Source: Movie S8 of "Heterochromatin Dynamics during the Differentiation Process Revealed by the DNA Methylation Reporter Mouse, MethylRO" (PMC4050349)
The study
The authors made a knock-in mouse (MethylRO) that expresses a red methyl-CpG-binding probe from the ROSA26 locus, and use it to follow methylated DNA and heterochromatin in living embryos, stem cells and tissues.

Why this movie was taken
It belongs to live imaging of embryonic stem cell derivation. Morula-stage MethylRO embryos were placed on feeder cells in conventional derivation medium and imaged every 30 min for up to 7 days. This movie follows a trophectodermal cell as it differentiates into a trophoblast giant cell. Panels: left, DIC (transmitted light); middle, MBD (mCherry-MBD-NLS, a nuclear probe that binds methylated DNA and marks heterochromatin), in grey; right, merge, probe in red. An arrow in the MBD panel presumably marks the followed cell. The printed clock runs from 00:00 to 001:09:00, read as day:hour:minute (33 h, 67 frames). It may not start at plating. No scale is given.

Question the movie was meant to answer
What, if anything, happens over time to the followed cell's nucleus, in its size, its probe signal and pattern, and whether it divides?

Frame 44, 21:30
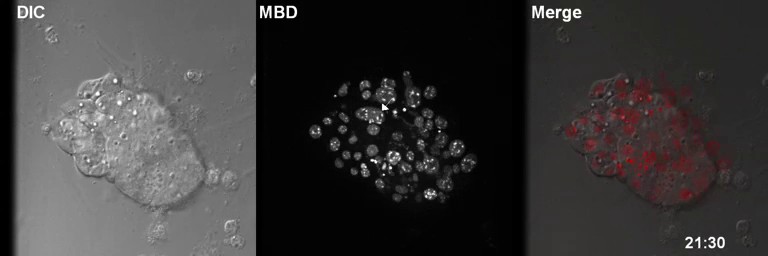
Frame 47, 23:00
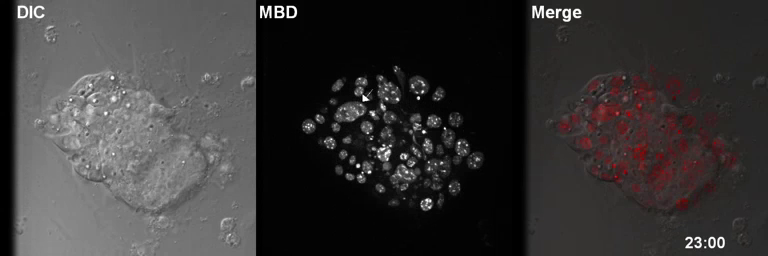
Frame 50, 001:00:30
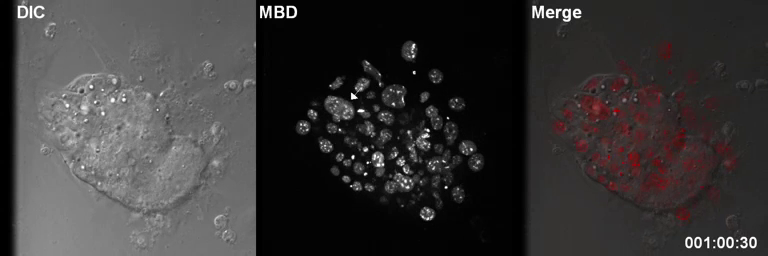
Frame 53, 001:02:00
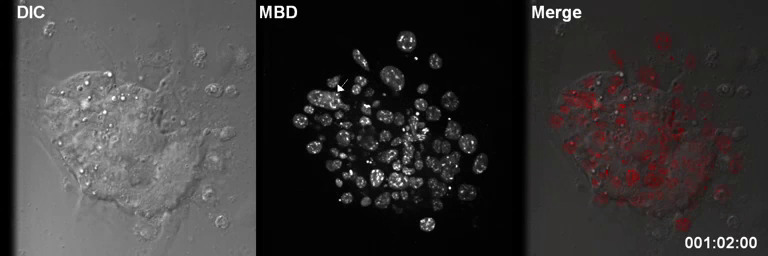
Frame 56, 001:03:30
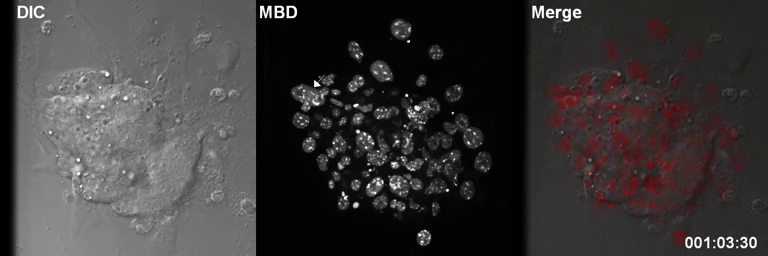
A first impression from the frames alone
Chromocentres of the followed nucleus fade and fragment during its fastest growth, then sharpen again. Seen: at 21:30 the nucleus holds coarse, bright probe foci. By 22:30-23:00, as projected area jumps by about 30%, the foci are finer, more numerous and closer in brightness to the nucleoplasm. By about 001:04:30 they stand out again. Large neighbours keep sharp foci in the same frames. Known: endocycling giant cells alternate S and gap phases, and pericentromeric satellites replicate as a block in S phase. Inference: the swing may mark one replication or decondensation episode of an endocycle. It could also be dilution of chromatin in a swelling or flattening nucleus followed by re-clustering. A reversible change is more informative than simple growth.

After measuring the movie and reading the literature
Giant-cell heterochromatin spots fade, then return, without division
While one early placental giant cell's nucleus grew without dividing, its bright spots of packed DNA faded for about three hours and came back; DNA copying is a possible cause, but it was not tested in this cell.

What is not known comes first: no replication marker, z-stack or DNA measurement exists for this cell, so the cause of what follows is untested.

A trophectoderm cell becoming a giant cell copies its DNA without dividing, and in mouse cells the satellite blocks that this probe lights up as foci replicate as a group in mid to late S phase (established knowledge). Do the foci of the followed nucleus really fade and return?

They do, in this one nucleus. Contrast falls from CV 42 at frame 43 to 30 at frame 50, mostly in the 1.5 h after frame 44, and recovers to 40 by frame 58. The dip does not depend on the outline and is present in every third of the nucleus. Neighbours stay sharp meanwhile. The number of foci does not rise, so 'fragment' is not supported. Contrast was also low at frames 36-38.

Is it replication? In the paper's PCNA movie, the same probe loses 38-45% of its contrast in 60-75 min, around the time PCNA is most clustered, in three of three measurable nuclei; one of the three partly regains it before mitosis. The paper says weakening starts in G2; these pixels put the start in late S. The giant-cell fall is similarly quick. Of two other large nuclei examined by hand, N2 dips about five hours later without shrinking, as asynchronous S phases, known in cultured giant cells, would allow. Chromocentres loosen reversibly as they replicate in myoblasts.

Several results speak against it. N1 loses contrast while contracting and keeps its coarse foci, so geometry alone can move this measure. Summed signal in the followed nucleus also rose at frames 36-44, when contrast was rising, so the rise is not specific to the fade. Most automatic tracks, 17 of 20, show no such dip, and one large nucleus shows none in about 17 h. The paper's ES cells keep their foci throughout the cycle. I therefore give replication or a G2-like stage about 40% and geometry about 35%.

The source paper reports only that foci strengthen and that no division occurs. Its Figure 6B seems to include the trough and the recovered state but not the earlier peak. I found no paper showing the swing in giant cells, though its parts are known. PCNA with this probe in outgrowths, in z-stacks, would decide: PCNA should cluster on the foci as contrast falls. If it does not, or if 3D contrast is constant, the reading is wrong.

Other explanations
1) Shape, rotation or thickness in a 2D projection, about 35%. For: contrast was low when the nucleus was narrow (36-38); N1's dip (CV 56 at fr 51, 35 at 55, about 44-45 at 59-60) goes with area shrinking 534 to 275 px and mean rising 60 to 88 while coarse foci persist, so 1 of 3 large nuclei shows geometry can do this. The N1 outline trims part of the nucleus at 54-55. Against: the followed nucleus spreads at nearly constant mean and its bright tail falls. A nucleus thickening as it grows would still fit. 2) Dilution by swelling, about 8%. Against: mean does not fall (94, 98, 97 at fr 44, 47, 50) and contrast returns at large area. 3) Overlap with small nuclei, about 7%. For: they touch it at 46-59. Against: the dip is nuclear-wide. 4) Focus, compression or display, about 5%. Against: neighbours N2-N5 stay sharp at 44-52, no spliced frame there and negligible saturation. A focus shift limited to this nucleus is not excluded. Remaining 5%: other causes.

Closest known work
Nearest: PMC6949026 (opened in passages): live mouse myoblasts, MeCP2-labelled chromocentres decompact locally and reversibly as they replicate. Same: methyl-CpG binder, reversible, S phase. Differs: cycling cells, and it stresses local rather than compartment-wide change. What is left as new: a nucleus-wide fade and return, without mitosis, in a nascent giant cell (1 clear cell, 1 likely repeat). PMC4050349 (source, opened): same probe; foci weaken from G2 in cleavage embryos; giant-cell foci only said to strengthen. PMC4029599 (opened in passages): TGCs asynchronously in S (26%) or G (74%); fixed cells, no chromocentre dynamics. PMC8279370 (opened in passages): TGC peripheral heterochromatin and lamin B1 changes over days, no reversible cycle. PMC12134209, PMC10309589 (abstract only): chromocentre histone variants in cycling cells; MYC and TGC polyploidy. Ten searches returned no live record of chromocentre contrast cycling in giant cells; a limited search of open titles and abstracts.

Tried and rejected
First automatic outlines merged a dim small nucleus at frames 37-44 and a hand-ellipse run printed no numbers; both replaced by a check. Fragmentation: rejected, counts flat. Whole-field focus or brightness change: rejected by neighbours. Automatic null test: 3 of 20 tracks have a CV dip >=20%; two are small nuclei with unchecked tracks (possible debris or swaps), the third is large nucleus N2. N1 was not recovered by this tracker, so 20 is not the full set. Neighbour tracks that merged (N1 frames 44-46, N5 frame 40) were not used. Rising summed signal as proof of replication: rejected, it also rises while contrast rises. Movie S7 too small to test.

